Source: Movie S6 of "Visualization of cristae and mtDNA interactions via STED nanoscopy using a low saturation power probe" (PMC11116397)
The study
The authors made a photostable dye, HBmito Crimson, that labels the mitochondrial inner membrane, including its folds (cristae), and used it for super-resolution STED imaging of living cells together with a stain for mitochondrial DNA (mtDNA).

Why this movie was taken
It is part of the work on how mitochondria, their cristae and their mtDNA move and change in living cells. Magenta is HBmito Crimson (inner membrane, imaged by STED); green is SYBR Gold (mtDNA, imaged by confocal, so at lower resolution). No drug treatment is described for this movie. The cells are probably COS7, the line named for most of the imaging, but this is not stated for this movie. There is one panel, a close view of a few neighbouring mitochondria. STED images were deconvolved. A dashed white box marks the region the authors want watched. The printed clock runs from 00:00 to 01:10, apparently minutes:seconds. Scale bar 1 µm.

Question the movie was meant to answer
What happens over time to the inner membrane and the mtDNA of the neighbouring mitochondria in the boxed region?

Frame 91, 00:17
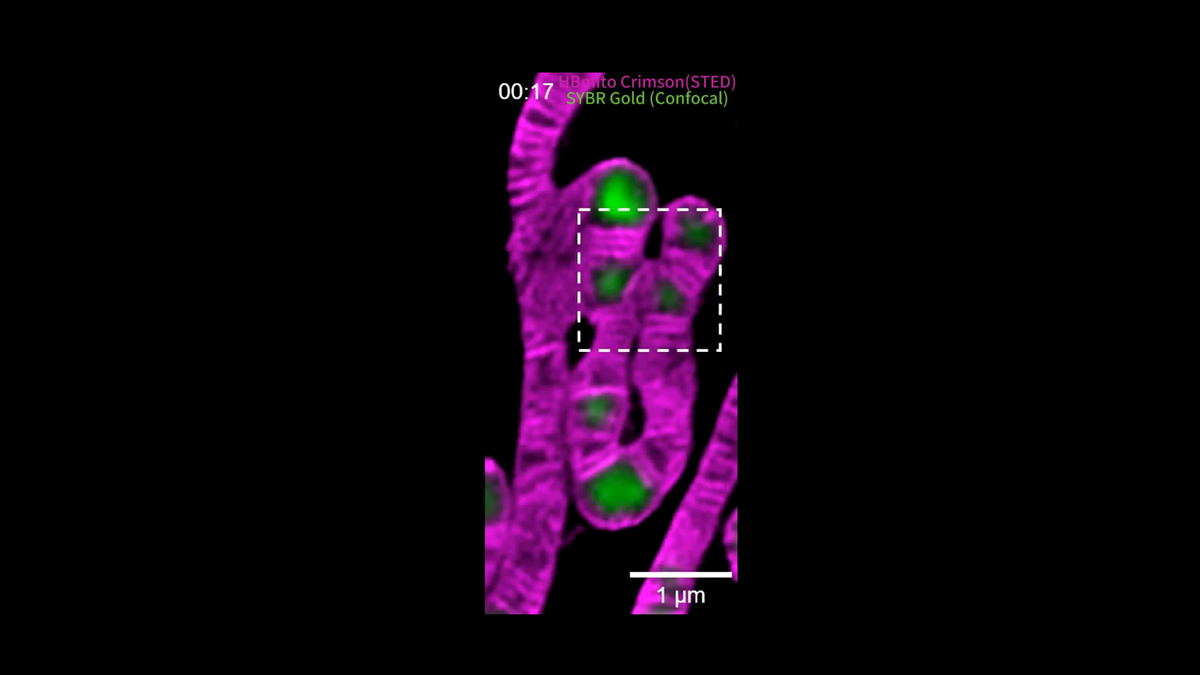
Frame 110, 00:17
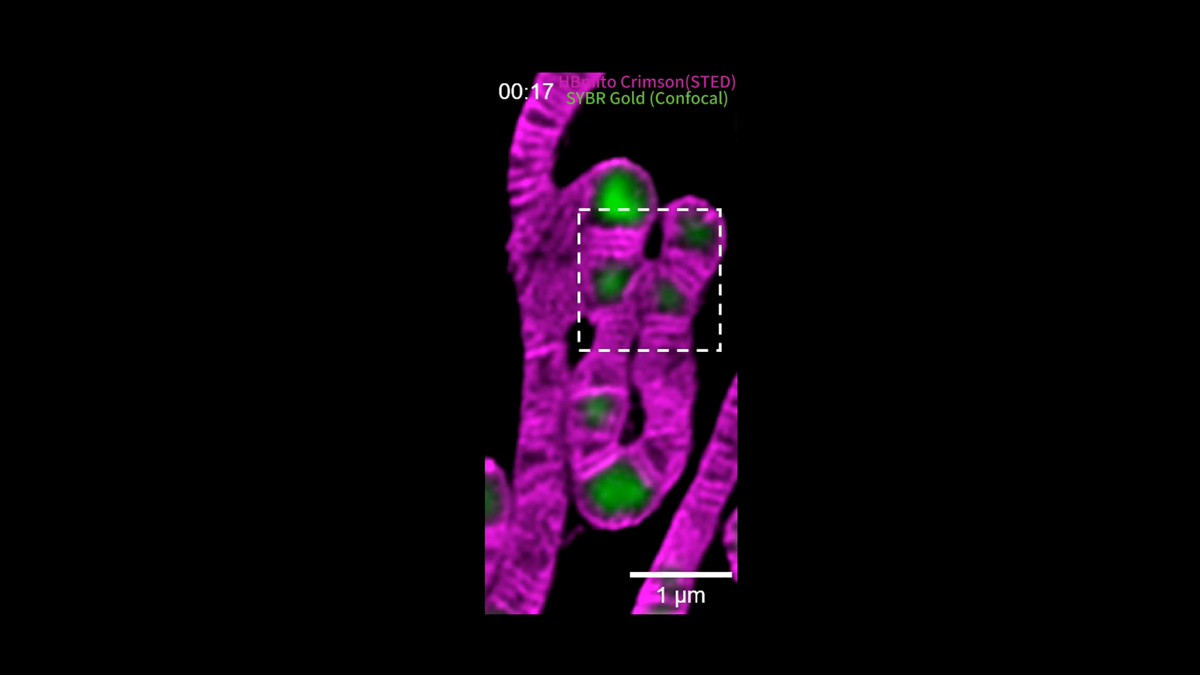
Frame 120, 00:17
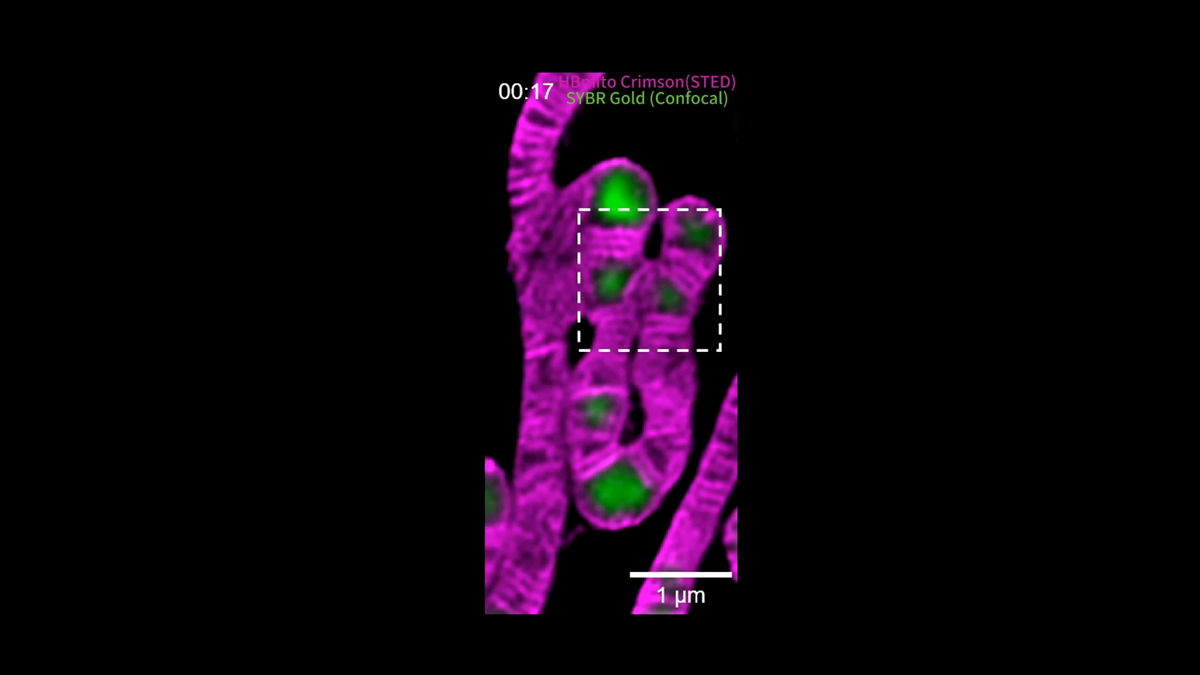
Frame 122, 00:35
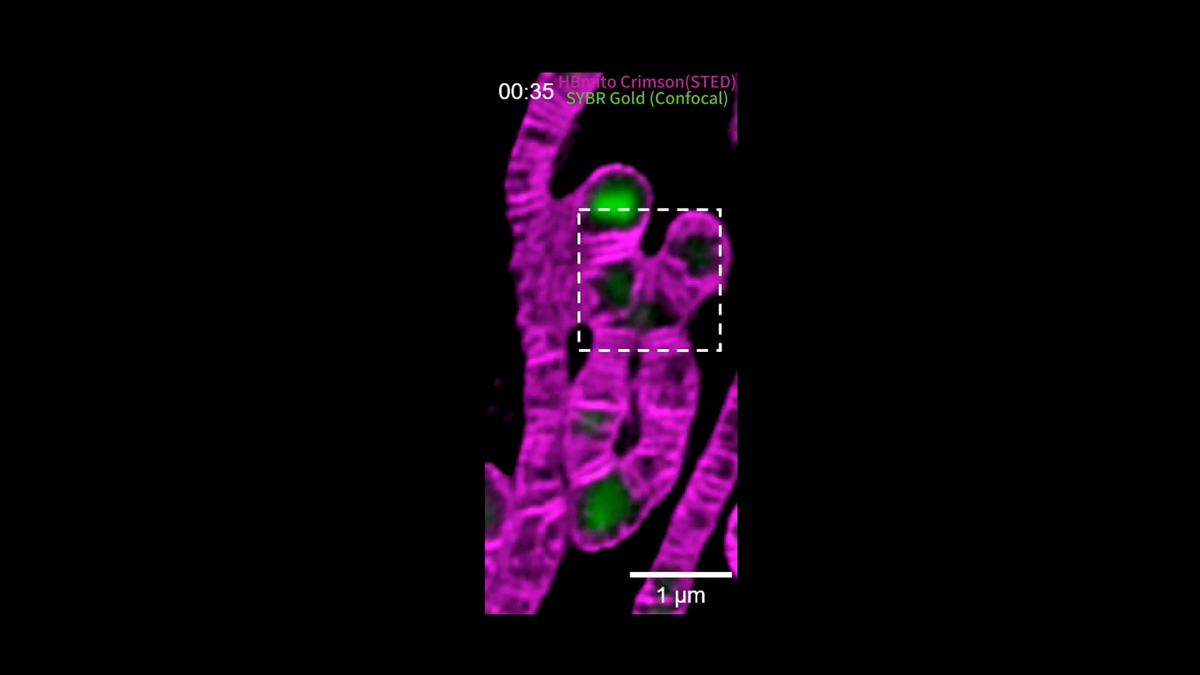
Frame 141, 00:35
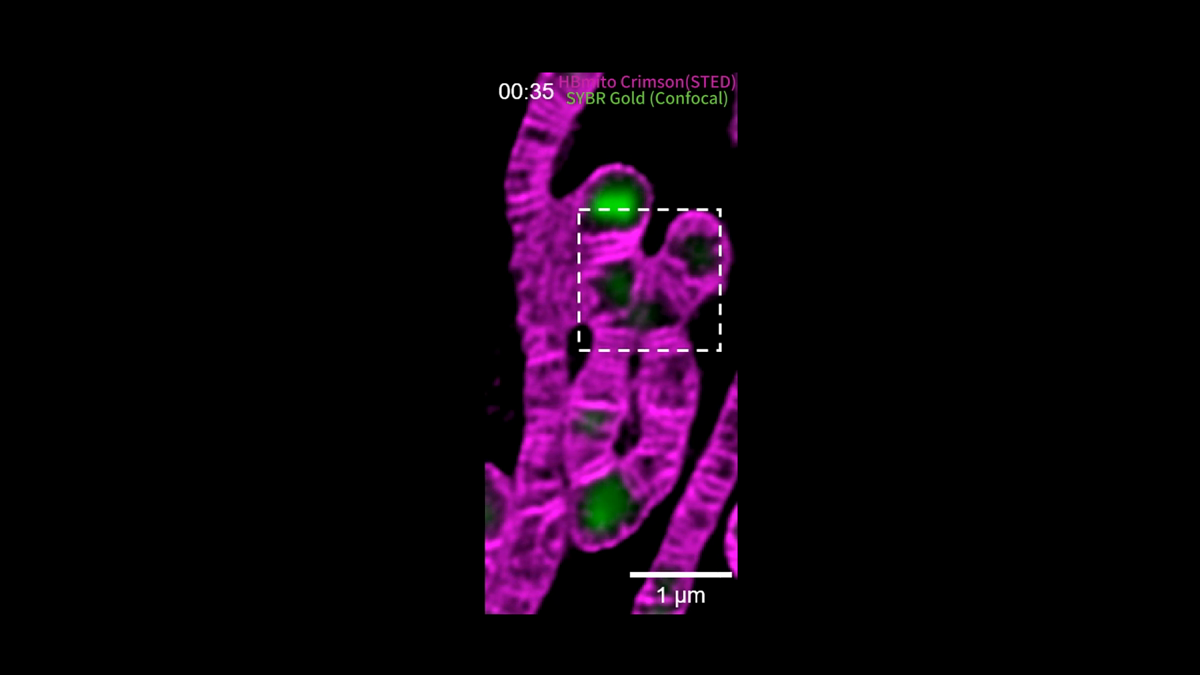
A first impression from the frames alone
Nucleoids bracket the contact before the boundary opens, then gather in a crista-cleared chamber at the junction. Seen: at 00:17 an oblique inner-membrane line separates two SYBR Gold spots, one on each side of the contact. At 00:35 the line is short and broken, and one spot straddles it. At 00:52 the two pockets look continuous. At 01:10 one bar of mtDNA signal lies across a crista-poor space, while cristae below the floor of that space persist. Established: fusion joins matrices, and nucleoids usually sit in matrix between cristae. Inference: the junction formed where both arms already had crista-poor, mtDNA-bearing pockets. Such pockets might favour inner-membrane fusion because fewer folds stand in the way. This differs from mtDNA simply crossing after a fusion elsewhere. The 17 s gaps hide whether membrane opening or mtDNA movement came first.

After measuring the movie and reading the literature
Mitochondrial arms join where their DNA spots face
In one recorded event, two side-by-side mitochondrial arms appear to join at facing fold-free pockets that each held mitochondrial DNA, and the DNA signal ends up in one shared pocket; the source paper already shows this event and offers the same explanation.

Three tests that the claim needs cannot be run on this movie: matrix exchange between the arms, a z-stack, and faster imaging. A fourth, repetition in Movie S3, came out against the gathering step.

The observation itself is real, for one event. The movie contains five images, 17 s apart. At 00:17 two crista-poor pockets, each holding a SYBR Gold spot, face each other across an intact inner-membrane partition. At 00:35 the partition has thinned and its lower end is low in membrane signal; the pockets join only at the most permissive threshold. At 00:52 and 01:10 they form one pocket at every threshold, reaching about 0.48 µm², with one bar of mtDNA signal inside. Cristae just below stay bright. Relative to an untouched spot, the bar carries 1.94 units against 1.65 for the two facing spots at 00:17. But the total dips to 1.01 at 00:52, and the free-tip spot fades to nothing by 01:10, so nucleoids cannot be counted.

The best explanation is inner-membrane fusion between arms whose mtDNA-bearing voids face each other. That is inferred. In S3, the one other fusion where it could be measured, the junction also holds mtDNA, but the joining arm's spot stays 0.5-0.7 µm away behind strong membrane signal. The shared chamber is thus seen in 1 of 2 fusions. S2 does not resolve cristae.

The paper already reports all this. Fig. 4f shows these images, Fig. 4g draws the facing nucleoids and crista-free bridge, and Fig. 4h plots 18 fusion-to-mtDNA distances. The text says that loose voids near mtDNA lower the pressure for remodelling. The first reader's inference is the authors' own hypothesis, and its causal part is untested.

Two qualifications remain. First, proximity alone is weak evidence: random outline points in four movie fields lie a median 0.40-0.63 µm from a spot, 43-86% within 0.55 µm, against about 15 of 18 published events read by eye. The excess is clear or absent depending on the field. These fields are few and author-chosen, so this limits the claim without refuting it. Second, the two "parallel mitochondria" share a smooth outline around the bottom nucleoid, which Fig. 4f crops away and Fig. S13d keeps. They may be limbs of one hairpin, but a dividing membrane at the bend could not be excluded. Fig. S14 shows a fusion in which one partner has no mtDNA, so facing nucleoids are not required.

Verdict: confirmed, already in the source paper, low interest. The useful next step is a chance control along each contact.

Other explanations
1. Chance geometry (fusion anywhere on these closely packed arms is near mtDNA): about 0.5 for the proximity part. For: random outline points in S3-S6 have a median nearest-spot distance of 0.40-0.63 µm over four spot thresholds, 43-86% under 0.55 µm. Fig. 4h, read by eye, has about 15 of 18 fusions under 0.55 µm. P is 0.004 for a null of 0.50, 0.05 for 0.62, 0.34 for 0.76. Against: most of the nulls lie below Fig. 4h, so a true bias is possible.
2. Arms sliding over each other in depth, no fusion: about 0.15. For: single plane, the mitochondrion to the left also abuts, the arm tip changes shape at 00:52. Against: the partition disappears and the floor cristae stay sharp.
3. Membrane joined earlier, below the box, so that only cristae rearrange: about 0.15. For: at 00:00 no dark gap separates the arms at y=145-190 (IM minimum 101-147). Against: a gap line is seen at 00:17, y=190 (minimum 44).
4. Focus or display artefact: under 0.1. Pocket thresholds were scaled to each frame, but the SYBR sums do vary.
5. Light-induced swelling enlarging the pockets: about 0.25 as a contributor. For: the pockets grow, and the paper reports crista widening during prolonged STED. Against: only five images, and cristae below the box persist.

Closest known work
Nearest: PMC11116397 (source, opened): same event, same order, same explanation. Left as new: only two checks, the chance comparison and the possible hairpin reading, both inconclusive.
PMC11385563 (commentary, opened): branch-point voids hold nucleoids in about two-thirds of cases; remodelling influences nucleoid position.
PMC6712041 (opened): nucleoids occupy voids between crista groups; follows fission, not fusion sites.
PMC9907107 (opened): mtDNA stays trapped in voids between crista stacks; fusion shown but not related to mtDNA.
PMC7382495 (opened): STED of cristae during fusion; passages read say nothing of mtDNA there.
PMC7478960 (abstract only): nucleoid transport by tubulation at ER contacts.
PMC9725753 (abstract only): ER-contact nodes hold fusion and fission machinery, a possible common cause.

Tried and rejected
Ordering membrane opening against mtDNA movement: not possible; by 00:35 both have changed within one step.
Showing that fusion sites prefer nucleoids: null run on four movies at four thresholds; the answer depends on movie and threshold (a first version without margins gave medians of 0.41-0.51 µm).
Repeating the chamber in S3: came out against. Two of the spots detected there are the drawn arrow and were ignored.
Proving the hairpin: IM along a path round the bend crosses bright lines (up to 226-251) and the low-IM bulb in all five images; a line profile cannot tell a crista from a dividing membrane.
Counting nucleoids in the bar: sums go 1.63, 1.01, 1.94, too variable.

